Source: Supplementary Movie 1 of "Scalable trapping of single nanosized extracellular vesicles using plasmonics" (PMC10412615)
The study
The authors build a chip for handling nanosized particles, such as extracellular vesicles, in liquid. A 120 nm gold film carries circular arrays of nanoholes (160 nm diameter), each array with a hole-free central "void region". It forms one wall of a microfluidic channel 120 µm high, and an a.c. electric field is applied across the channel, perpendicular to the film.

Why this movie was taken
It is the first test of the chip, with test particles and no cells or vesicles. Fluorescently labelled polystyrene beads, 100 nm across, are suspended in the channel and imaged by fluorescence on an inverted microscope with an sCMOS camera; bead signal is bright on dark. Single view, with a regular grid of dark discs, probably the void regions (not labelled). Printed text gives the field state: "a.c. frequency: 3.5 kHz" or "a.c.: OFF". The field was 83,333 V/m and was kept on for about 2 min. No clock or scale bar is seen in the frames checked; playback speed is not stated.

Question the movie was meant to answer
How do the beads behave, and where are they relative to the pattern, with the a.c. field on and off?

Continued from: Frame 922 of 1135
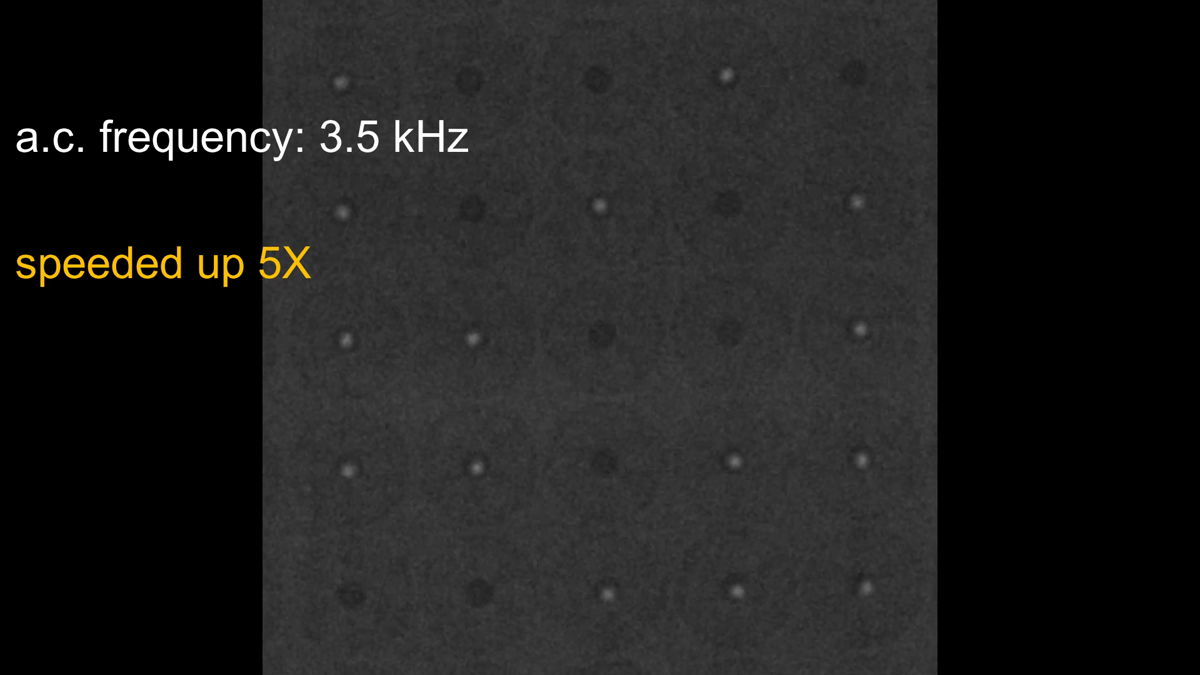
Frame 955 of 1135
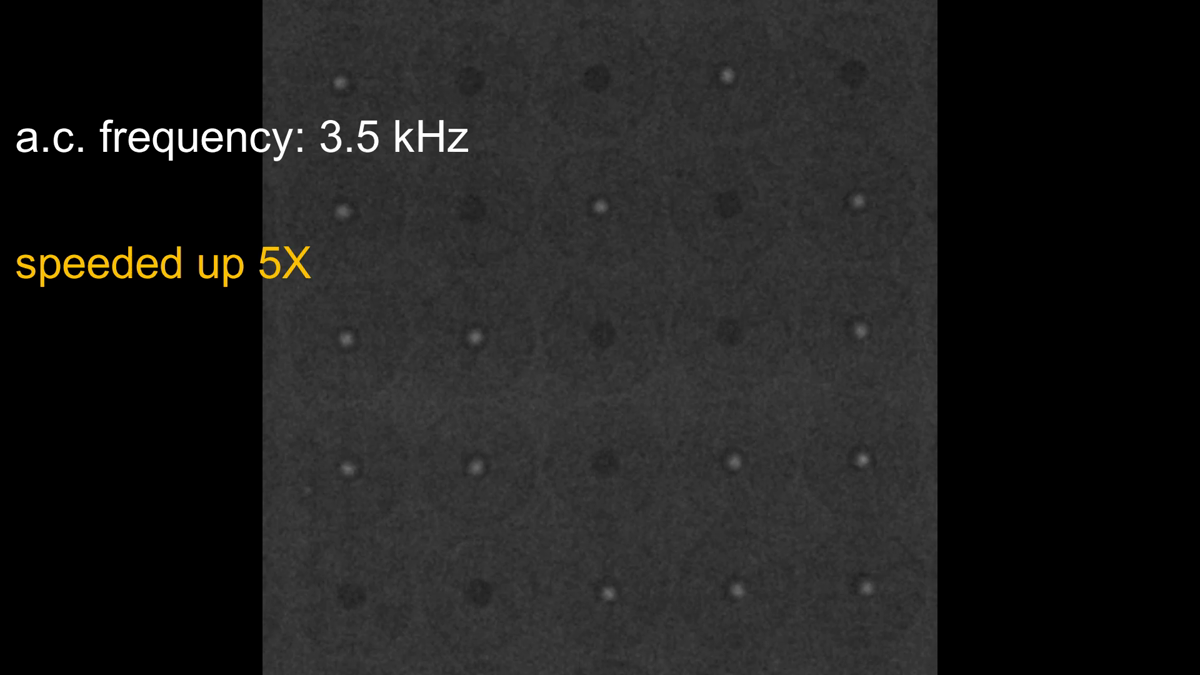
The arrays did not visibly change state: under the 3.5 kHz field the same 15 voids keep their beads, the other ten stay empty, and no free bead crosses the gaps. The beads' small shifts reverse between moments and their spots neither fade nor blur lastingly, so there is still no sign of slow escape, lifting off the film or appreciable bleaching.

The system therefore looks steady, with confinement continuing to outweigh thermal motion, and this state makes a clean baseline for removing the field. A free 100 nm bead should spread about 4 µm sideways in one second, so beads held only by the field-driven flow and a pull toward the gold should wander off or leave focus within seconds of switch-off, in unrelated directions. Beads stuck to the gold should stay where they are. Neither outcome has been tested yet.

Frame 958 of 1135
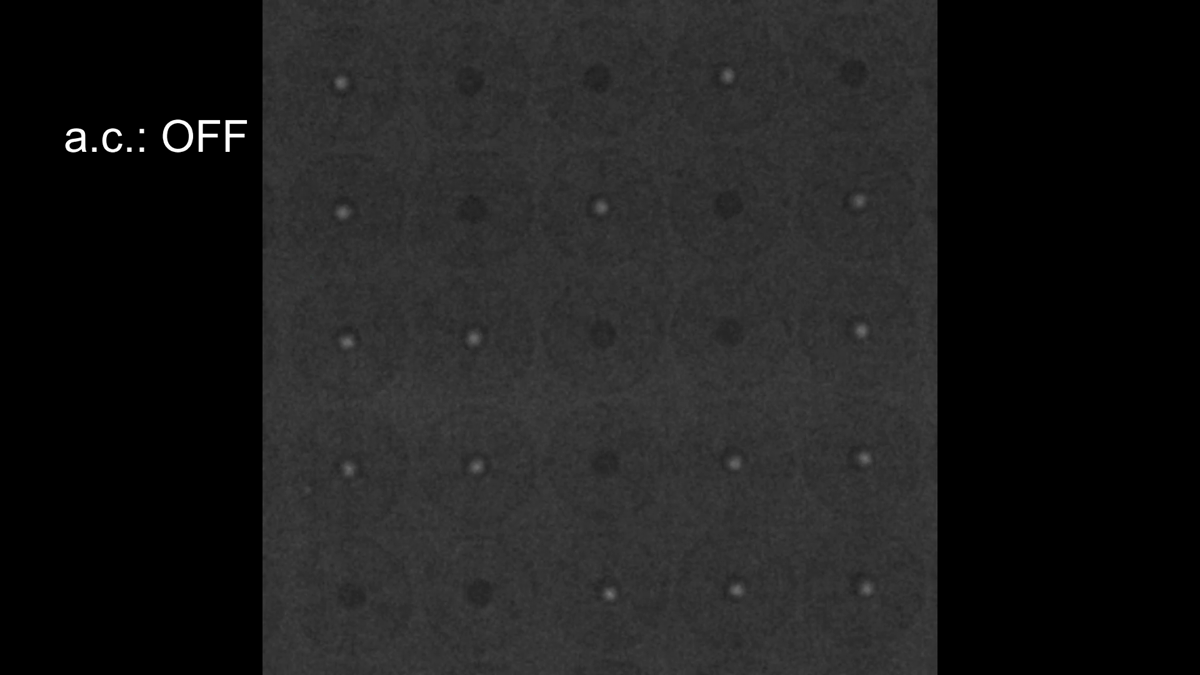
The a.c. field has just been switched off, so the release test has begun, but the beads have not yet visibly responded. All 15 still sit near the centres of their voids, with the same small jiggle as before, and the ten empty voids remain empty.

The driving forces should already be gone: the ions screening the gold relax within a few milliseconds, and viscosity stops flow in a channel this thin within some tens of milliseconds. From here only Brownian motion, any residual drift of the liquid and adhesion should matter.

Only two or three frames carry the OFF label, and they bring at most a couple of fresh images, so the beads' staying put does not yet favour sticking. The caption may also not mark the switch exactly. If the field was on for about 2 min, the images shown so far are spaced about 0.3 s apart, which puts all the captures in roughly the first six seconds and makes the rest a hold of nearly two minutes.

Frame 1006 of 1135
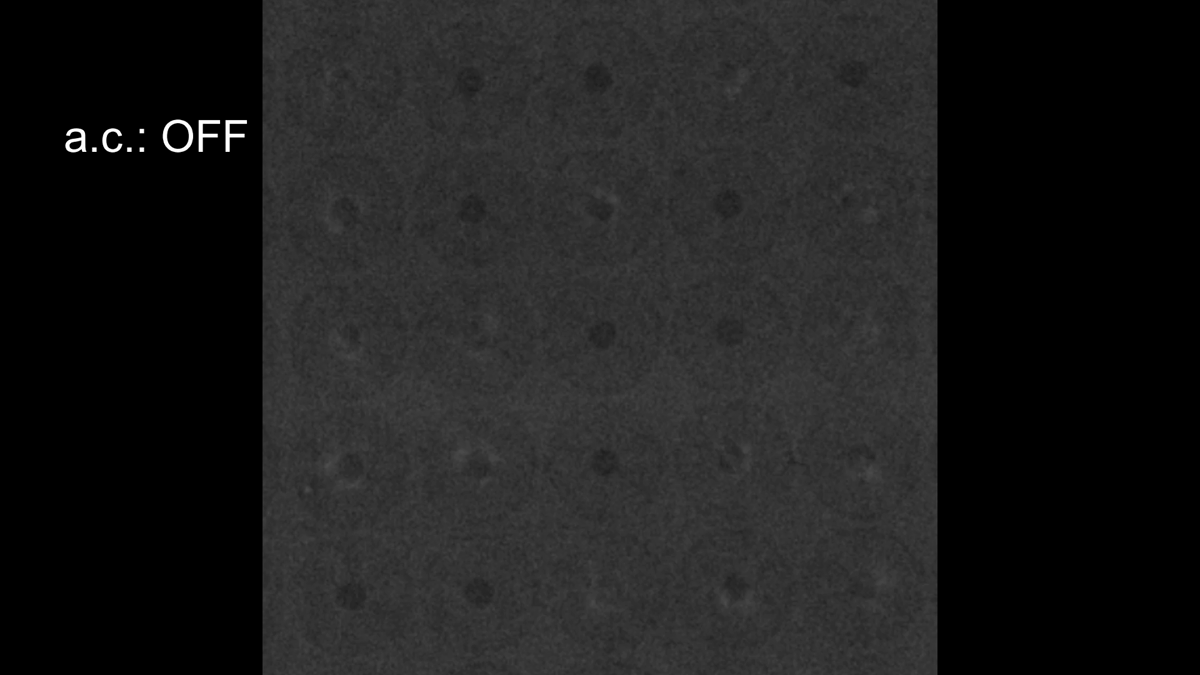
The beads are now leaving their voids, so the field was what held them, and permanent sticking is ruled out as the main reason. Release is staggered: the first void of the fourth row loses its compact spot almost at once, the lower-right void follows, then about half of the 15 empty in a burst. Three spots last longest before going too. All of this takes five successive images, about 1.5 s. Varied timing with no shared direction argues against a channel-wide drift.

The stagger is not frozen video, because the lingering beads keep shifting from image to image. They stay near full brightness and jiggle about as much as they did with the field on, so they look loosely held until they go. A trapping flow that ends a little after the caption, or weak contact that still lets a bead move, could delay them; a bead diffusing freely should already have smeared out.

Faint patches and broken arcs remain around the vacated voids, whose dark discs show again, as expected of beads diffusing sideways and lifting out of focus. Bleaching would not leave such displaced light. The equally bright spots before release mean that patches on several sides of a void probably come from one moving, defocused bead. The fourth-row speck stays, supporting adhesion or a defect there.

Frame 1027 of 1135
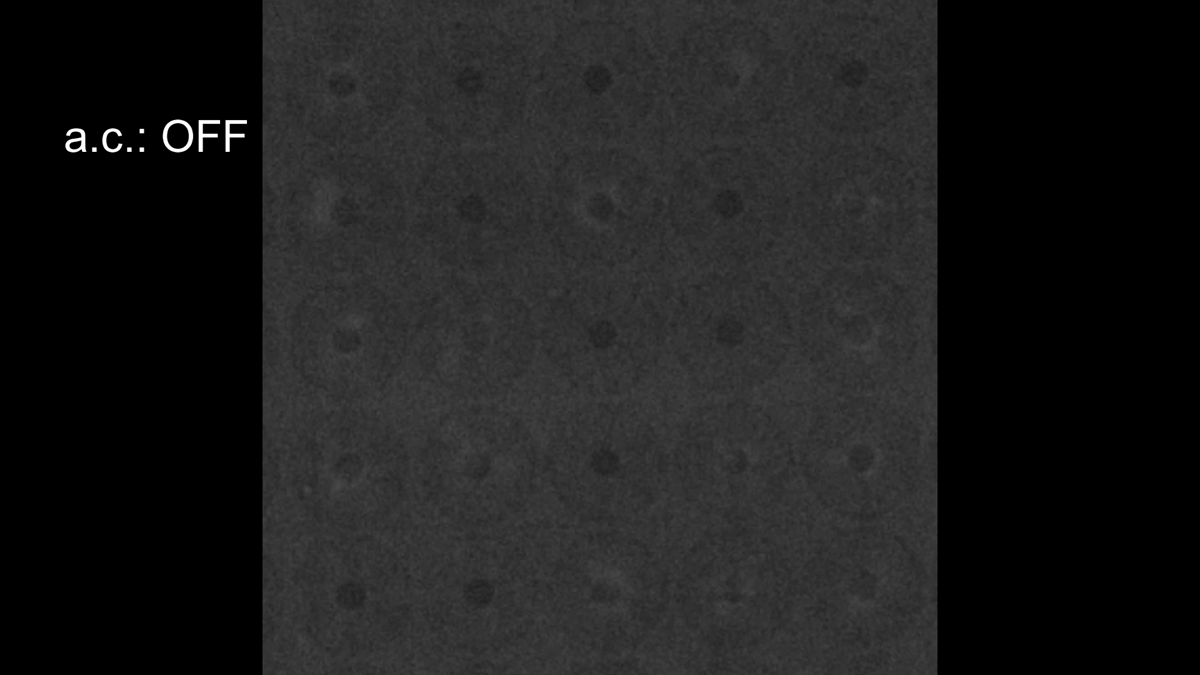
The released beads are now wandering freely near the voids that held them, and none is drawn back. Beside the first void of the second row, a faint patch lies below and to the left, then below, then to the left; beside the second void of the fourth row, it moves from upper left to below, then weakens toward the right. Patches elsewhere shift in unrelated directions, which fits Brownian motion and argues against residual flow or a channel-wide drift.

The patches mostly become broader and less sharply peaked, probably because beads are also diffusing away from the film and out of focus. The light summed around each array does not fall, so the beads are spreading rather than bleaching. A patch that changes sides fits one moving bead per void.

The ten voids that never filled show no such patches, so the beads have not visibly spread to neighbouring arrays. With the field gone, nothing counters diffusion, and the local concentration is slowly dissolving.

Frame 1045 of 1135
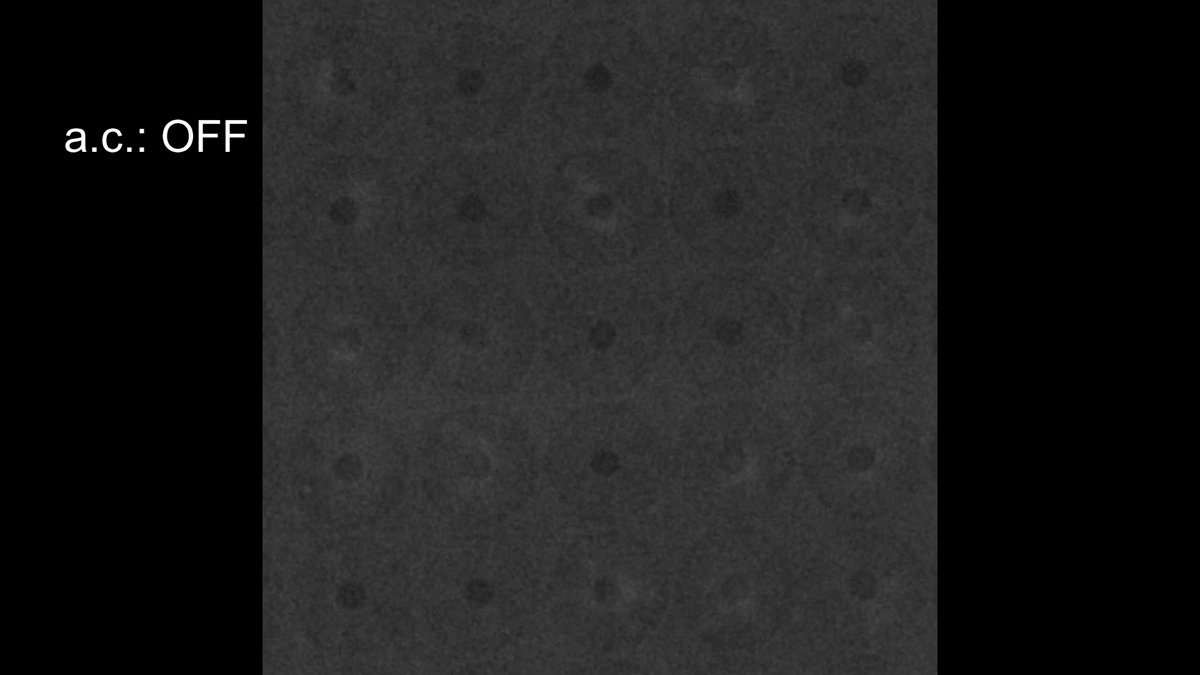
The beads are still diffusing freely around the voids that released them, each changing direction on its own. Beside the first void of the second row, a patch goes from the left, through a barely visible stage, to the upper right; at the first void of the middle row it goes from above to the right and then below. At the fourth void of the top row it shifts from upper right to below. These reversals have no shared direction or return to centre, as expected of Brownian motion without trapping flow.

Fading is not one-way: the patch below the second void of the fourth row brightens, then weakens again. Beads probably wander up and down as well as sideways.

The patches still hug their own voids, so dispersal is incomplete. The discs still look dark inside the patches, but averaged over the vacated voids the added light is as strong over the disc as beside it, and the trapped beads were plainly visible there too. The gold therefore does not hide beads over a void; the disc simply starts from a darker background.

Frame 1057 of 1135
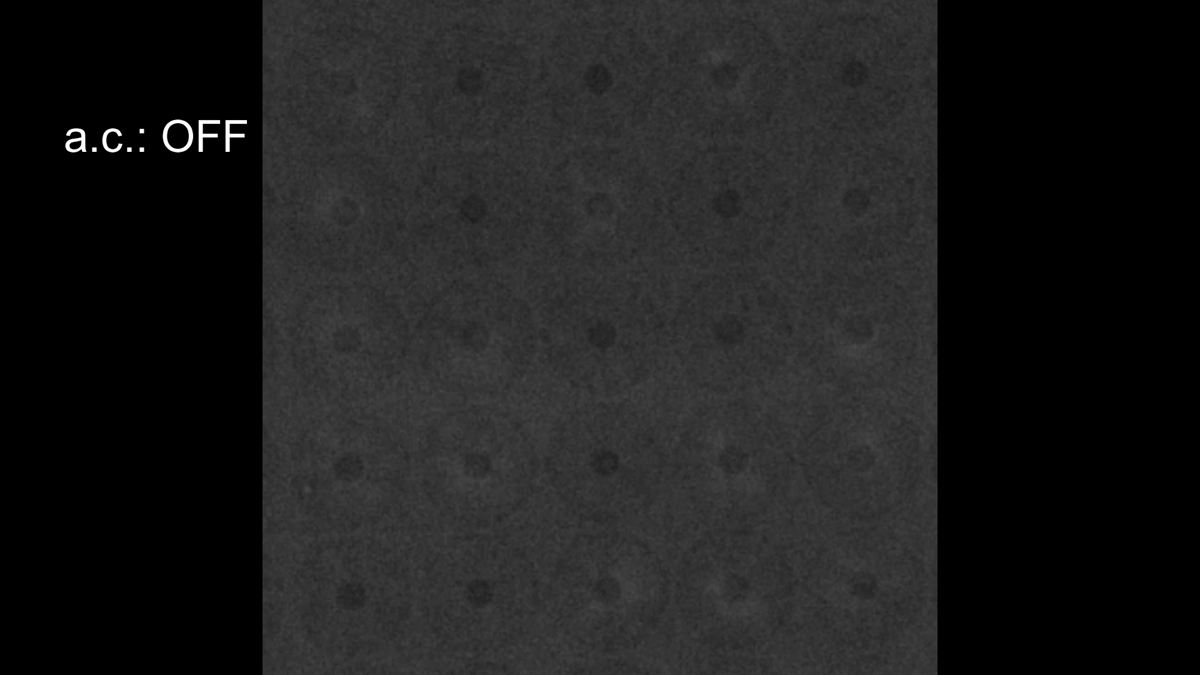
The released beads keep diffusing, and their light is now spread more thinly around the voids that held them. At the first void of the second row, the patch shifts from upper right to the left; at the fourth void of the top row it passes from below right to above, while at the right-hand void of the middle row it stays near the lower side. These unrelated moves again fit Brownian motion without a trapping flow. The brighter crescent below the first void of the middle row has dissolved into a faint haze, probably because that bead moved farther out of focus.

Many once-filled voids look paler than the ten that never filled, which remain crisp and dark. Defocused bead light probably overlaps them, so those beads have not gone far. The first void of the fourth row and the lower-right void, the earliest to release, now look darker than most other vacated voids, perhaps because their beads have had longer to disperse.

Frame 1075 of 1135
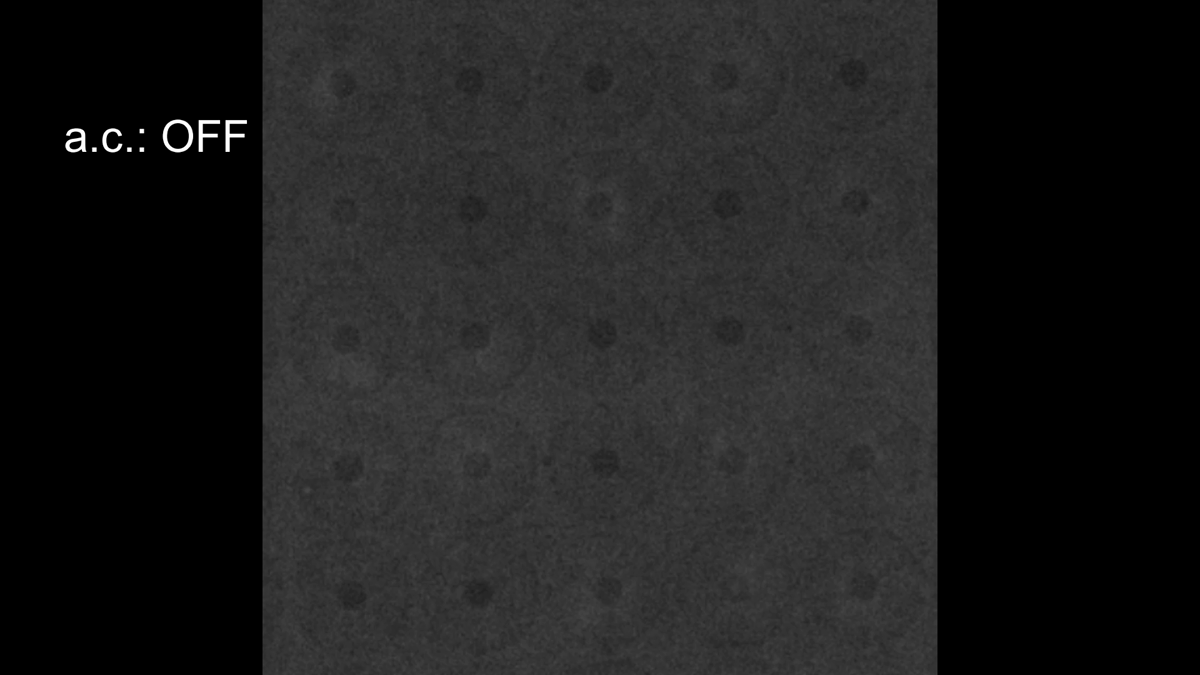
The released beads are still diffusing independently, and their light is spreading out from the arrays that held them. At the first void of the second row, a patch moves from the left to below left and then almost disappears. At the third void of the bottom row it goes from the right to above and then below left. The light summed around the once-filled arrays does not decline, so the patches are broadening rather than bleaching.

The fourth void of the bottom row has nearly lost its dark disc without regaining a compact spot. Defocused light probably overlaps it, as when a bead wanders back over the void by chance, which is not recapture.

Light also comes and goes to the left of the lower-right void, so its earlier darkness was not good evidence that its bead had dispersed further. More likely such paleness fluctuates as beads move sideways and vertically.

The never-filled voids stay crisp and dark, so there is still no visible exchange between arrays, although strongly defocused beads could go undetected.

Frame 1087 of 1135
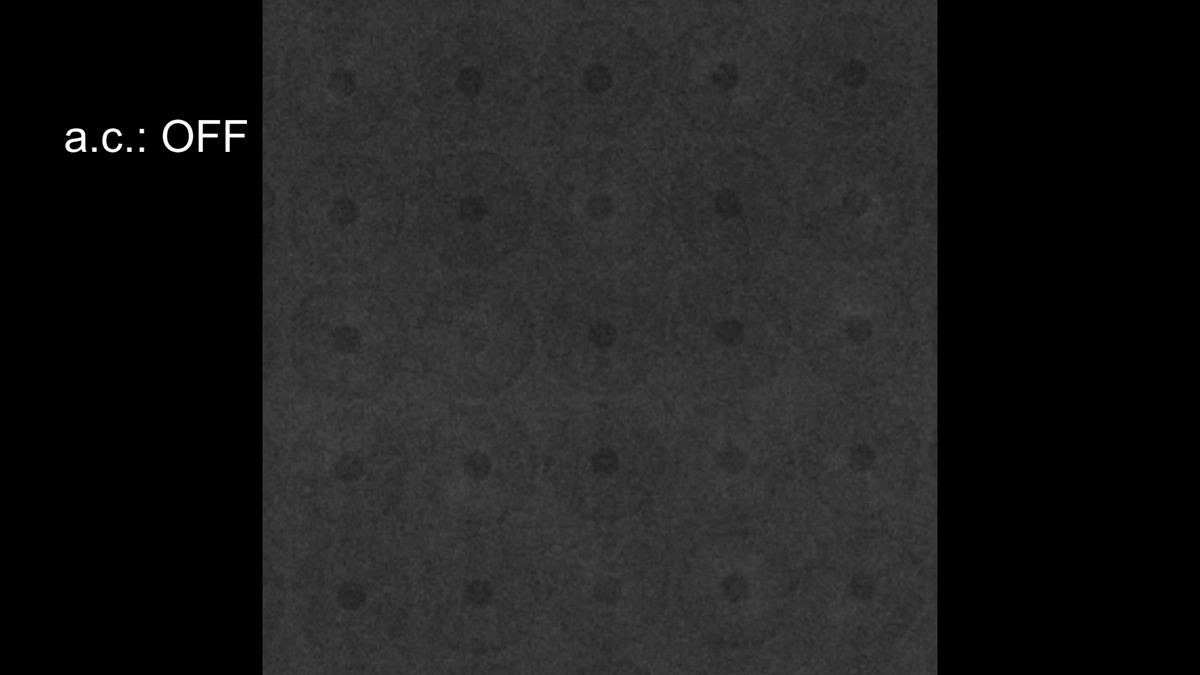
The beads released by the arrays are still diffusing independently, with no trapping flow to bring them back. The fourth void of the bottom row regains its dark disc, which supports the earlier reading that a defocused bead was passing over it by chance. The second void of the middle row now nearly loses its own disc, probably for the same reason, again without a compact spot.

Light shifts from above to below left at the second void of the fourth row, appears above the right-hand void of the middle row and to the right of the void above that, and fades below the first void of the middle row. These changes share no direction. They all occur between one fresh image and the next, about 0.3 s apart, which is long enough for a free bead this small to move two or three micrometres.

The ten never-filled voids stay dark, so the beads probably remain within reach of the arrays that released them.

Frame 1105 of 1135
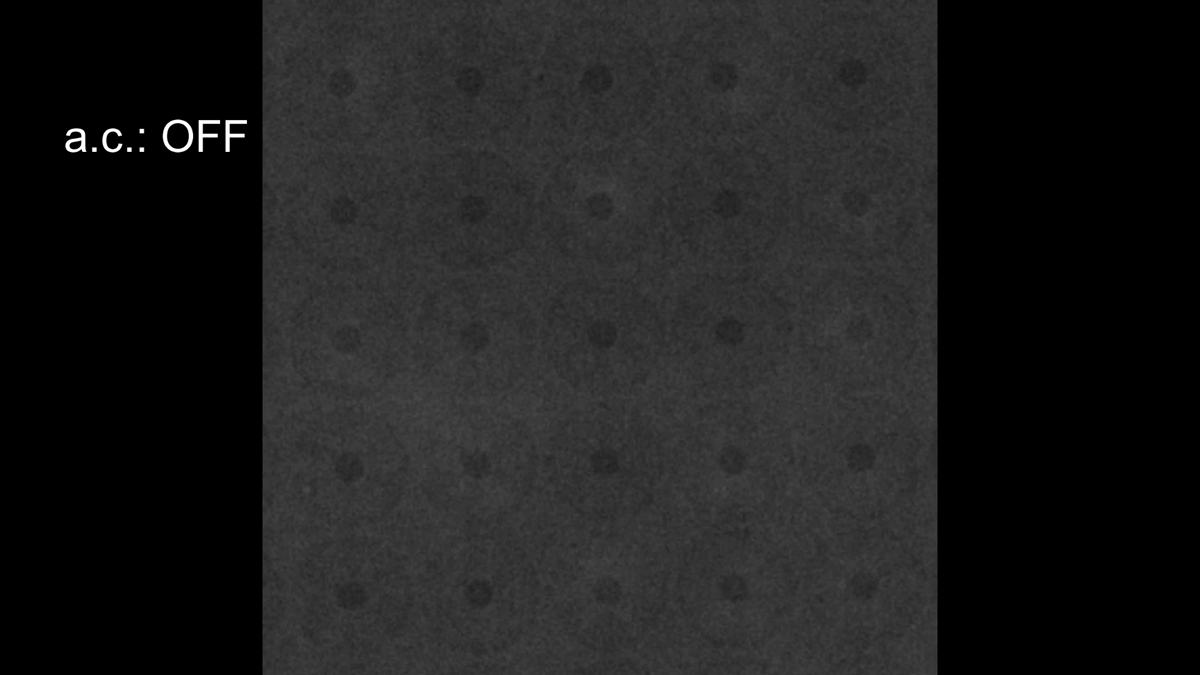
The released beads are still wandering at random, and their light is becoming harder to assign to single arrays. The second void of the middle row regains its dark disc and keeps it, so the defocused bead light there has moved off, as at the fourth void of the bottom row before. The right-hand void of the fourth row pales and then darkens again, while the right-hand void of the middle row grows paler by the end. Beside the third void of the second row, light goes from lower right to above, again with no common direction or recapture.

A broad, weak haze now lies in the gap between the first two arrays of the middle and fourth rows. It is well above the slight brightness that gap showed while beads were trapped, and comparable gaps elsewhere have risen less, so it probably comes from beads that have moved outward and farther from focus. If so, some beads are no longer confined to the close surroundings of their voids, as my earlier notes suggested.

